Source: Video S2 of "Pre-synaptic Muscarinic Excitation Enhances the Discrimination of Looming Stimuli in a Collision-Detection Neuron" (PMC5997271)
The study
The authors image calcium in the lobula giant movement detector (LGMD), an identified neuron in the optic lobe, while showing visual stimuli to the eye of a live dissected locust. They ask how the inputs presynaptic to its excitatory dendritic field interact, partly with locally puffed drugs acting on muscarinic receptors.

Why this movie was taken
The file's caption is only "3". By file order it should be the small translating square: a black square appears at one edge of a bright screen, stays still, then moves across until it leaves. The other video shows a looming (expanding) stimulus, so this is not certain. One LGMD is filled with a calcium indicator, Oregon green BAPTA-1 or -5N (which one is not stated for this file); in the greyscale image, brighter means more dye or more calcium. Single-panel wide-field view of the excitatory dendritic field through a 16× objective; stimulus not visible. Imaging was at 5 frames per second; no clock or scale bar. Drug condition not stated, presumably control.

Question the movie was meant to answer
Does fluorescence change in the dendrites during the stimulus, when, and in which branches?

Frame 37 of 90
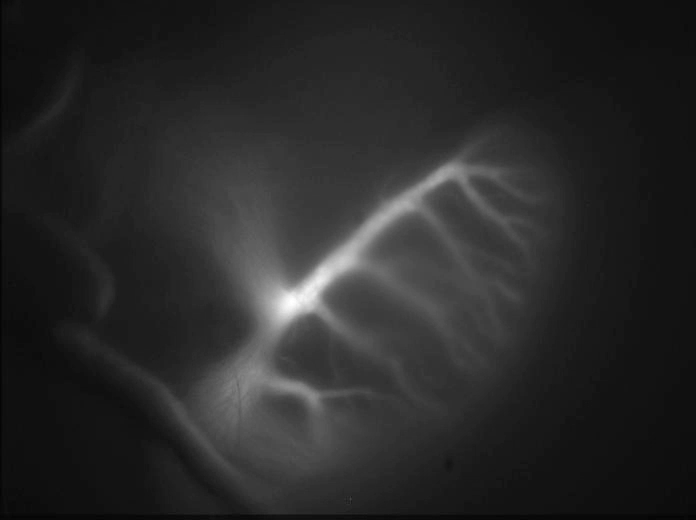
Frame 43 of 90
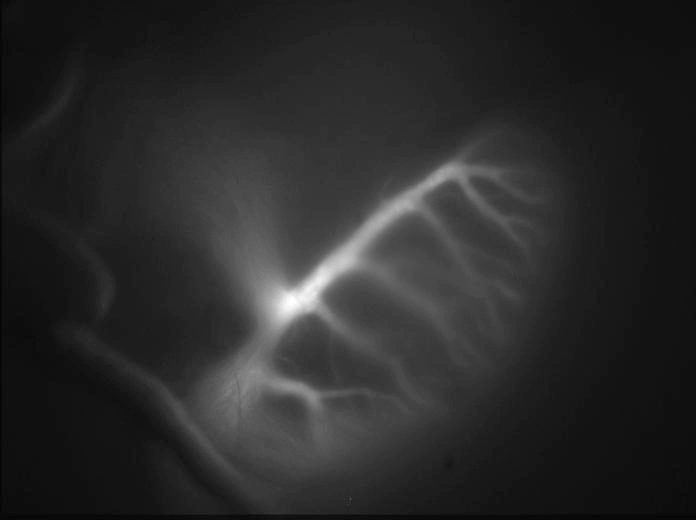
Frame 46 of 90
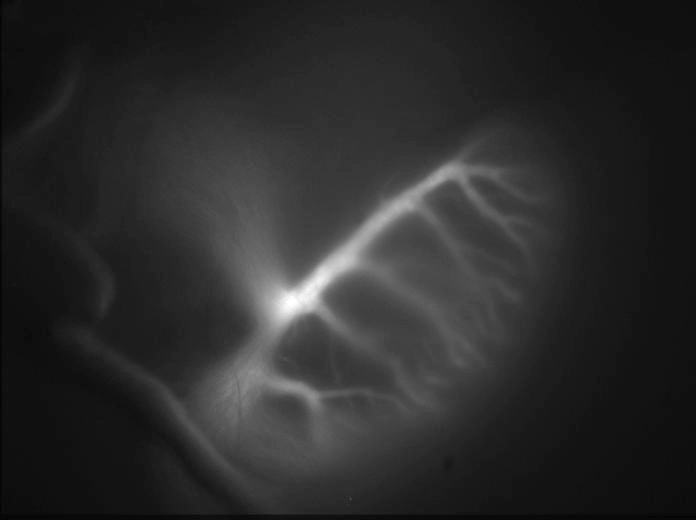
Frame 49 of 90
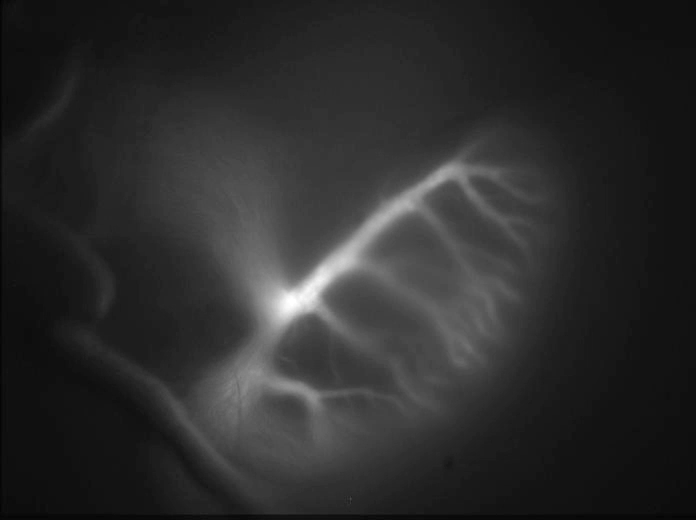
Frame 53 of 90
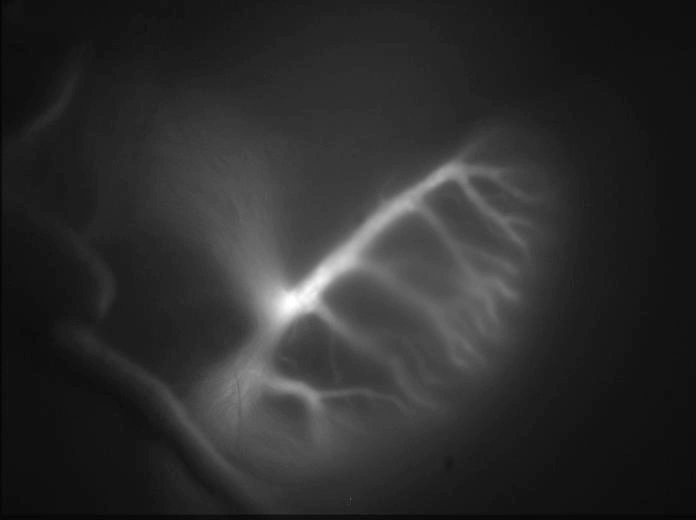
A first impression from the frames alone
A second part of the same cell responds as a unit and turns down before the mapped wave reaches the far end. Frames: while calcium moves branch by branch around the fan for about 4 s, the flare's regions rise and peak together near frames 51-52 (up about a quarter). They then fall while the fork beyond the fourth branch and the outermost twigs are still gaining. The trunk between the two gains only 3-4%, so neither diffusion along the trunk nor scattered light from the fan easily explains a much larger gain in the flare. Established: another dendritic field of this neuron (field C) has been reported to respond uniformly to a dark moving dot. Inference: the flare may receive an input without a map, or may report spiking near the spike initiation zone. Its early fall would mean that total drive or output adapts, or is inhibited, before the object leaves the mapped area. The summed activity of the fan may also peak near this time, so a simple readout of total excitation is a rival explanation.

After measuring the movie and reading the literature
Spike-triggering stretch of a locust neuron lights up
In one movie of one locust neuron, a blurred stretch opposite the input fan brightens all at once and starts dimming before the last fan branches peak; it is probably the zone where the cell makes its spikes, though no spikes were recorded.

The limits come first: this is one cell in one clip. The tests that would settle the question (spike recording with this region in focus, a second cell, a reversed sweep) cannot be run here.

As a dark square sweeps, calcium moves round the LGMD's excitatory fan, whose regions peak in order from frame 41 to 62. On the other side of the cell, a blurred flare brightens as a unit: 8 of 8 regions peak at frames 51-53, before the summed fan at 55. Distal regions gain 27-30%. The flare has its own spatial maximum, while another blurred tuft gains only 3-6%. Diffuse light also peaks at 51; after subtracting it fully, 6 of 8 regions keep their peak, one proves to be nearly all haze and the most proximal loses its peak. The first reader's observation is therefore confirmed, but its edges are uncertain. The trunk's small percentage gain partly reflects its bright baseline.

The likeliest identity, by inference, is the neurite running to the spike initiation zone. In the looming movie a better-focused process leaves the hub in the same direction, gaining up to 82% against 12% at the hub. In both movies decay quickens away from the hub, and here this survives removal of trunk light. The source paper labels a patch in this position 'SIZ' in Fig. 3 and attributes its calcium to channels opened by spiking. A signal driven by spikes pools all branches, so synchrony is expected. Field C, reported to respond without a map, may contribute or be the source.

The stronger claim, that output adapts or is inhibited before the object leaves the map, is not established. The lead is 2-4 frames. Summed fan drive with a fitted decay predicts a peak 1-3 frames later than observed. Omitting the last two branches improves the fit in 8 of 8 regions, but one of these is mostly haze, so the preference is not specific to the flare; fan mixtures in proximal regions do use the last branch. In the looming movie the lead is only one frame.

The paper reports the SIZ signal for looming. Its maps for the translating square, apparently from this cell, colour only the fan. Absence from a map says little, since Fig. 5 also omits the patch for looming. PMC9674337 already reports field A peaking later than field C and the SIZ for looms. What remains is one unplotted example of a known pattern. Sweeping the square in both directions while recording DCMD spikes would separate adaptation, which follows elapsed time, from uneven input, which follows position.

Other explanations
1. Dendritic field C with an unmapped input, about 17%. For: PMC9674337 reports simultaneous field C activation, some of it to a black dot, and fan-like field C shapes. Against: stronger to ON than to dark stimuli (2.4 times for looms); position and distal-fast decay match the SIZ neurite. A mixture is possible.
2. Scattered light only, about 8%. For: haze peaks at 51; mixtures of fan traces fit flare regions with R2 0.94-0.99, so time course cannot exclude it; one of 8 regions is almost all haze. Against: separate spatial maximum, a neighbouring tuft that gains little, and 6 of 8 regions keeping 4.5-8.0 levels.
3. Readout of total fan activity with a locally faster decay: compatible with the SIZ reading; explains part of the lead.
4. Diffusion along the trunk, about 2%: half-rise is no later distally than proximally (44-46 throughout).
5. Drift, focus or compression, about 1%.

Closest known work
PMC9674337 (opened, passages; figures not viewable) is nearest: same neuron, SIZ calcium imaged; field A peaks later than field C and the SIZ for looms; black translating squares activate field A in sequence, with some uniform field C activation (Video 5). Left as new: only the timing of the probable SIZ signal against a translating sweep in one cell; I did not find such a trace in the passages read, but its videos were not seen.
PMC5997271 (source, opened, passages and figures): SIZ signal for looming; no trace for the square.
PMC5947989 (opened, passages): model places T-type calcium and calcium-dependent potassium channels at the SIZ and half of the neurite; supports the mechanism.
PMC12582412 (opened, passages): DCMD firing during vertical translation; no imaging.
Peron and Gabbiani 2009 (adaptation, SIZ calcium) is cited by these papers; not found in the search, not opened.

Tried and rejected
Drift, saturation, compression: not the cause. Haze subtraction: 6 of 8 regions survive, 2 do not. Trunk-light subtraction: decay gradient unchanged. Mixing fan traces: fits well, so cannot discriminate. Dropping late branches: better in 8 of 8, but also in the haze-dominated region, so not specific. Appearance of the square: first fan ROI +5.4%, flare at most 0.7%; too small to use. Deconvolved drive: flare above half-maximum to frame 50, summed fan to 52-53; only 2-3 frames. Looming movie: SIZ leads summed fan by only 1 frame.

